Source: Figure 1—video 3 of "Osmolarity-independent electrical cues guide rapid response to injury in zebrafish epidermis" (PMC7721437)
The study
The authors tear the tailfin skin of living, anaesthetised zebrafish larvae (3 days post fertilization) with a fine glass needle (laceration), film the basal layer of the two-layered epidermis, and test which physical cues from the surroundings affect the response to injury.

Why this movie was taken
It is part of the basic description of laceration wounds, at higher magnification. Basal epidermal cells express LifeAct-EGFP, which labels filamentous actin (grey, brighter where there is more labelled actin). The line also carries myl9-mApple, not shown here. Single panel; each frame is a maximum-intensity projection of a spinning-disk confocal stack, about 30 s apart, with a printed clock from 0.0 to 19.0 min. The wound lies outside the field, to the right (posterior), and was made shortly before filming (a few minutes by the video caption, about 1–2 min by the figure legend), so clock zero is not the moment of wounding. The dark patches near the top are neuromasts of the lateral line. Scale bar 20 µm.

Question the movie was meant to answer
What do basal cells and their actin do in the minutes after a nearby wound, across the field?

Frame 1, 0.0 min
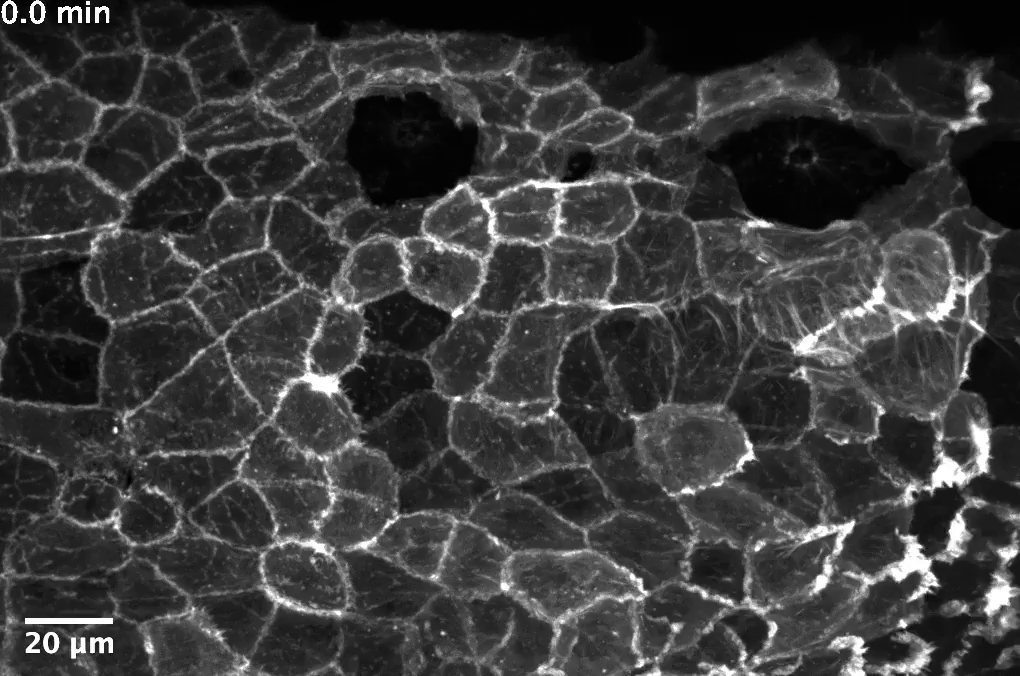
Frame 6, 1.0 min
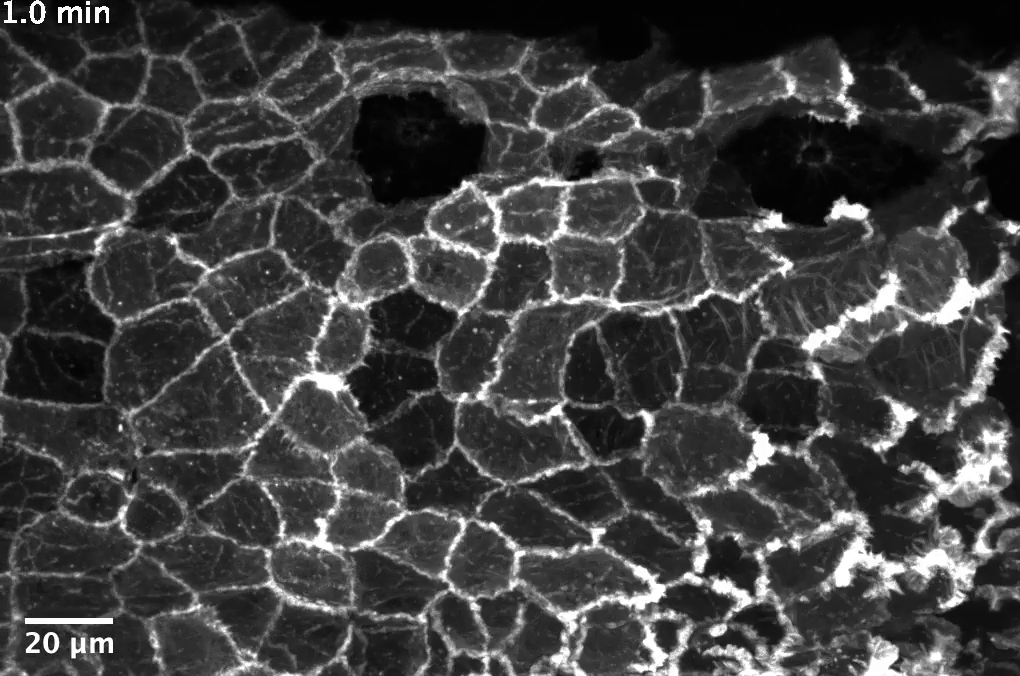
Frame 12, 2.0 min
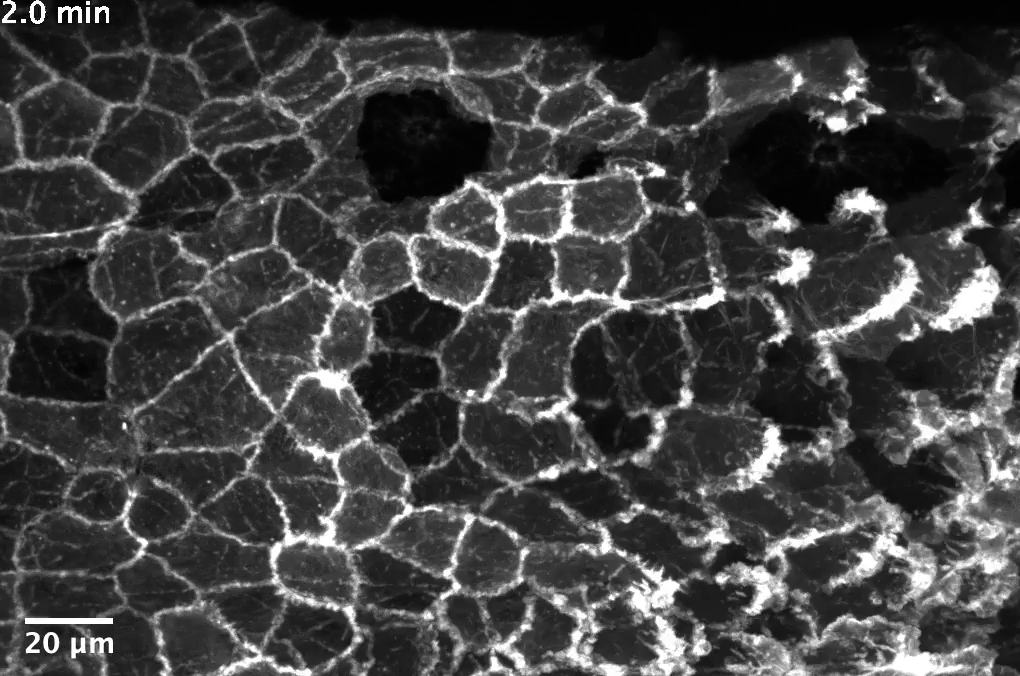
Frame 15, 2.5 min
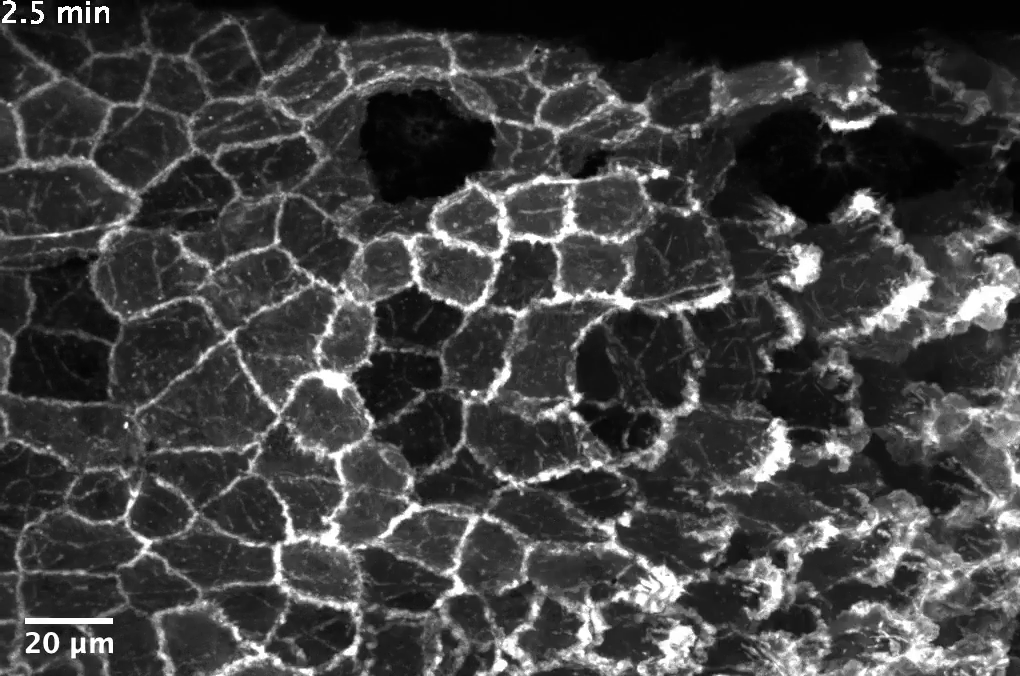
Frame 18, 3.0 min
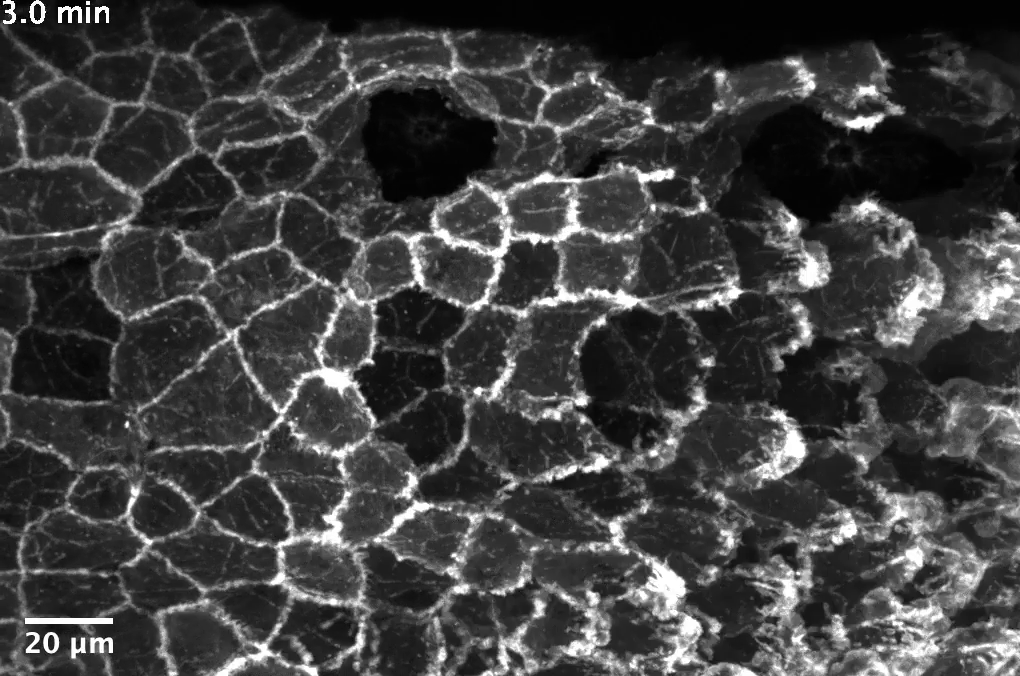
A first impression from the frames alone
Early actin bundles run across the wound axis, vanish within about 2 min, and are replaced by streaks along it. Seen: at 0.0 to 1.0 min several posterior cells carry fine, nearly parallel F-actin bundles running steeply dorsoventral, roughly across the direction the tissue stretches and the cells later crawl. They thin out by about 2 min. By 3.5 to 4 min the same region shows streaks and rods pointing along the anterior-posterior axis. Inference: stress fibres usually align with stretch, so the first set is not simply a sign of being pulled toward the tear. It may be an older array parallel to the fin margin, arcs made by the first protrusion, or folds from compression or cell swelling just after wounding. Losing it may be a step in gaining front-rear polarity. The notes mention the bundles and their loss but not the mismatch in direction.

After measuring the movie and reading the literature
Crosswise actin bundles fade in three cells
In one wounded zebrafish larva, three of the five wound-side skin cells with the clearest actin bundles across the future crawling direction lost them between about 1 and 3 minutes after filming began, one kept its crosswise signal, and one could not be followed.

What cannot be tested comes first: these files have no pre-wound frames, z-planes, myosin channel or second larva at this magnification. Whether the bundles existed before injury, where they sit in the cell, and why they go is unknown.

What is seen is small. At the first frame, a few basal cells below the posterior neuromast and beside it contain fine actin bundles running from back to belly, across the later crawling direction. Five posterior segments are clearly of this kind. Three lost the crosswise signal to 13-27% of its start by 3 min and turned toward the body axis; one kept it; one could not be tracked. Among 11 trackable mid-field and anterior segments chosen by the same rule, one turned and none lost half its signal (Fisher p=0.033). With a looser rule the difference is not significant (4 of 8 against 2 of 16, p=0.13), and both rules were set after seeing the movie. One segment that did not switch may belong to the same cell as one that did, so the counts are fragile.

The wider claim fails. Of 34 posterior segments at time zero, 9 lie near dorsoventral and 19 near the body axis. Seventeen ventral ones already carry streaks along the body axis and keep them (+0.40, then +0.38). The dorsal strip shows no paired change (n=15, p=0.98), nor does the hand-picked rectangle (n=8, p=0.46). Loss of a crosswise array is therefore not shown to be a step toward polarity.

Timing and replacement are also looser than described. In two of three hand-placed boxes the crosswise signal had no net loss until after 1.5 min, and streaks along the axis rose and stayed in only one. Frames between show rods at mixed angles, so one set does not simply rotate into the other. Interior actin dimmed in all three, but also in a ventral cell that never had the bundles.

The best reading, about 55%, is that a local bundle array is taken apart in these few cells as their edges begin to protrude. Folds or out-of-plane change remain possible. The tissue extends along the body axis from the first frame, but earlier deformation is unknown, so a paradox with stretch is not established.

The paper's Figure 1D shows the bundles at 0 min and largely gone at 2.5 min; the passages I read never mention them. Nearest opened work is stress-fibre loss behind mammalian wound edges over hours. The minutes-scale loss of crosswise bundles in three living cells is all that is left as new.

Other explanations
1. Membrane folds or wrinkles smoothing out as the tissue extends: 20%. For: the projection cannot exclude it and extension is along AP. Against: thin filaments that branch or cross. Untested without z-planes.
2. Bundles moving out of the bright part of the projection, obscured by deformation, or tracking and box error after 2 min: 15%. For: masks are warped and boxes hand-placed. Against: loss is also visible by eye, and cells selected in the same way elsewhere do not lose half their DV ridge (0 of 11).
3. Arcs made by the first protrusions: under 10%. Against: bundles span cells before large protrusions and fade as these grow.

Origin is a separate question within the main reading, not decided: a resting array, or one induced by tearing, recoil or swelling in the minutes before filming. Fig 3 shows about 1.5-fold swelling by 90 s in hypotonic medium, but swelling was not measured in these cells.

The direction mismatch with stretch is unproved: extension is measured only from frame 1, and culture studies report stress fibres either along or across stretch (abstracts).

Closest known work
Nearest opened: PMC4660216 (passages). Same: stress fibres dissolve in keratinocytes behind a wound edge. Differs: mouse and human, hours, ephrin-B dependent, no direction described in the passages read. What is left as new: loss within minutes, in 3 cells of one live larva, of bundles that lay across the crawling axis.
PMC7721437 (source, passages and figures opened): same cells; polarisation and elongation reported, bundles visible in Fig 1D but not described.
PMC5140269 (passages): calcium-driven actin reset within seconds to minutes; stress fibres much less affected, so it does not simply explain this.
PMC3933569 and PMC8610420 (abstracts only): stress fibres along or across stretch; persistent treadmilling stress fibres in migrating fly follicle cells.

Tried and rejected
Field-wide switch from DV to AP: rejected. Pooled ridges suggested it, but segmented cells do not. Rotation of one set: not supported by mixed-angle intermediates. Regression to the mean: tested with mid and anterior cells selected in the same way; it does not explain the strict set, but the looser cut is not significant. Other cells that did not switch: 109 (-0.18 to -0.23), 115 (-0.15 to -0.17), 137 (-0.22 to -0.50, more DV), frames 1 to 18. Calcium reset as the cause: downgraded. Repeats: resolution too low. Segmentation splits some cells (101 and 115 look like parts of one cell, and behaved differently), which weakens all counts.

